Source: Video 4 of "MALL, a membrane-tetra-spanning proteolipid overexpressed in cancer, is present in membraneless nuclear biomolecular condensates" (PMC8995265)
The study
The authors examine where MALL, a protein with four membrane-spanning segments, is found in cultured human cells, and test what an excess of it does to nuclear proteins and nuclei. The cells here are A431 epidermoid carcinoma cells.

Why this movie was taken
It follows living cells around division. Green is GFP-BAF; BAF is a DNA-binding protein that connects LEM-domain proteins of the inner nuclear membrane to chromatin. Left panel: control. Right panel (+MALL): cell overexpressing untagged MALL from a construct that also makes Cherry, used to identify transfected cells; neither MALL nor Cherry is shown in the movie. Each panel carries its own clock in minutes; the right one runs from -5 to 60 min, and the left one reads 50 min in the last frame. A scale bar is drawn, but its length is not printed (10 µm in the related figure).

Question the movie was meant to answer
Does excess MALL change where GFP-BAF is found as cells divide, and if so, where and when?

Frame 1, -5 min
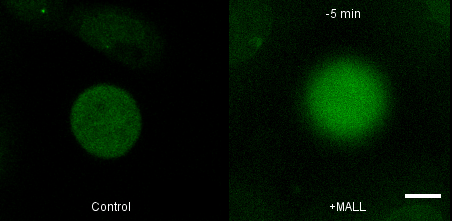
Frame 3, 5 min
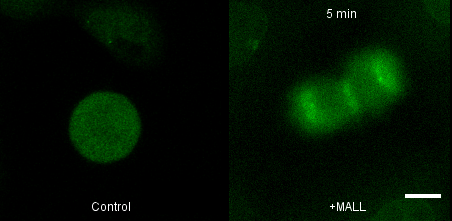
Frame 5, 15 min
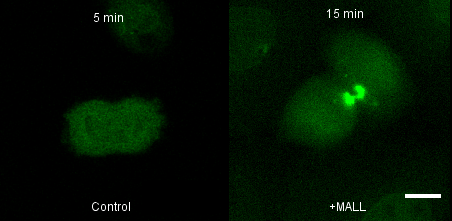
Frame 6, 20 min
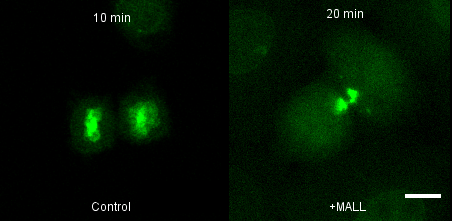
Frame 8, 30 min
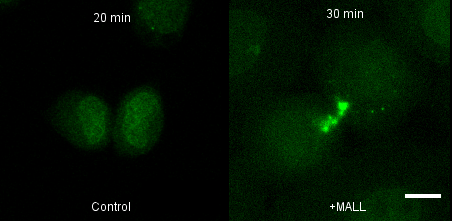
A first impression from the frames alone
A transverse BAF band is replaced within 5 min by two intense BAF bodies flanking the division plane. Frames: at 5 min a thin, weak BAF line crosses the furrowed waist roughly perpendicular to the division axis. By 10 min two very bright bodies lie there instead, arranged along the axis, and a gap opens between them by 15 min. The control cleft never shows this. Inference: the closing furrow may sweep a BAF-binding membrane sheet or assembly inward, and the midbody may then split it in two. The notes used the band's orientation against a chromatin bridge, but chromosomes left unsegregated at the equator would also lie across the axis, so DNA is not excluded. The bodies look too bright to be just the compacted band, so more BAF probably arrives.

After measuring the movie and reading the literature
BAF band at division plane becomes two bodies
In one filmed dividing cell with excess MALL, a faint band of the DNA-binding protein BAF crosses the waist, and five minutes later a much brighter pair of touching BAF bodies lies there and then separates; the paper's own figure already points at both and shows no obvious DNA dye in them.

What could not be tested comes first: there is no membrane or furrow marker, no z-stack, no frame between 5 and 10 min and no Cherry-only cell. The change from band to bodies was seen in 1 of 1 GFP-BAF cell with excess MALL, and not in the one comparable emerin cell.

When a cell leaves mitosis, BAF normally returns to the chromosomes. The control cell does this, and its cleft stays dark, although no control frame matches the band stage exactly. In the MALL cell at 5 min a band crosses the waist, 88 degrees to the division axis, about 10 µm long and 2.5 µm wide. The same measurement at 1000 random places in this cell before anaphase never exceeded 22 grey levels, against 42 for the band, which is also sharper than the cell's edges. At 10 min a saturated dumbbell occupies the place. Its lobes touch and lie 17 degrees off the daughters' axis; they separate from 3 to 6 µm by 30 min. "Two bodies by 10 min" is slightly early. Local signal rises 2.6- to 5.1-fold. Whole-cell signal falls by 3 to 12% depending on the box, so extra BAF probably arrives, but a focus change could contribute.

Paired bodies recur in Video 3, with emerin in another MALL cell, and are absent from its control. The band does not recur: at 5 min that furrow is closed and bare.

The reader left DNA open. Fig. 7E shows this cell with a DNA dye: band and bodies look green without blue, the chromosome masses blue. That argues against a plate of unsegregated chromosomes, but only by eye and not against fine DNA. A blue speck lies beside the band, a thread persists to 100 min, and Fig. 7F nuclei taper into a BAF-bright bridge. BAF and emerin are both known on chromatin bridges. Plasmid DNA gathers the same proteins, but reportedly not between separating chromosomes.

I favour LEM-protein membrane at the central spindle (about 45%) narrowly over a thin chromatin bridge (about 35%). Membrane identity, sweeping, cutting and causation by MALL are untested; Fig. 7C shows no significance mark for BAF bridges.

The authors already arrow band and bodies and report BAF in unresolved bridges. What is left is the geometry and amount in one cell. Their panel labelled 15 min carries a 10-min stamp. The finding is real but largely in the source paper.

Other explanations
1. Thin or poorly stained chromatin bridge or lagging DNA coated with BAF and emerin, about 35%. For: GFP-BAF coats chromatin bridges (PMC13258145), and emerin marks them (PMC11446916); an axial thread lasts to 60 min here and 100 min in Fig. 7E; Fig. 7F nuclei taper into a BAF-bright bridge, no DNA stain in that panel; a blue speck lies at the lower edge of the band at 5 and 10 min; emerin streaks in Video 3 would fit a coated bridge too. Against: no visible blue in band or bodies; band lies across the axis. A small merged picture cannot exclude fine DNA.
2. Transfected plasmid DNA wrapped with BAF, emerin and LAP2beta, about 8%. For: MALL came by electroporated plasmid and no Cherry-only control is stated; same proteins gather (PMC10559310). Against: such foci form mainly before anaphase and away from the region between the chromosomes.
3. Focus shift, pre-existing bodies in another plane, or band and bodies unrelated, about 9%. For: single plane, blurred daughters, no band in Video 3. Against: bodies appear where the band was.
4. Overlapping edges or display artefact, about 3%. Against; the bodies persist for 50 min.

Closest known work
PMC8995265 (source, opened): nearest; same cell, band and bodies shown and arrowed. Left as new: only the cross-wise geometry, the axial turn and the 2.6- to 5.1-fold rise, in 1 cell.
PMC13258145 (opened, passages): GFP-BAF strongly recruited to Reversine-induced chromatin bridges in an Ankle2-dependent way; same protein and place, but DNA bridges and no MALL.
PMC11446916 (opened, passages): emerin marks chromatin bridges; emerin-rich micronuclei from their resolution have more membrane, more BAF and less DAPI. Similar low-DNA product, but from chromatin bridges.
PMC10559310 (opened, passages): plasmid foci gather BAF, emerin and LAP2beta, but not between the anaphase chromosomes.
PMC8776997, PMC11835388, PMC10668030: not opened, abstracts only. The abstracts returned by my 7 searches described no transverse BAF band turning into paired bodies; full texts were not searched.

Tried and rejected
Overlap of blurred edges (disfavoured: band 9 px wide, edges about 20-25 px). Noise (rejected: 42 vs maximum 22 of 1000; that null comes from frames 1-2, before anaphase). Bodies as merely the compacted band (not supported: 2.6- to 5.1-fold more signal, but focus not controlled). A whole chromosome plate left at the equator (disfavoured by SiR-DNA). Band as a repeatable stage (not seen in Video 3). Pixel-level colour measurement of Fig. 7E was not possible (files not in the sandbox), so lack of DNA is by eye. Video 3 maxima and saturated counts in a check include the printed clock and were not used; Video 3 bodies are judged by eye. No focus test on neighbouring cells was run.

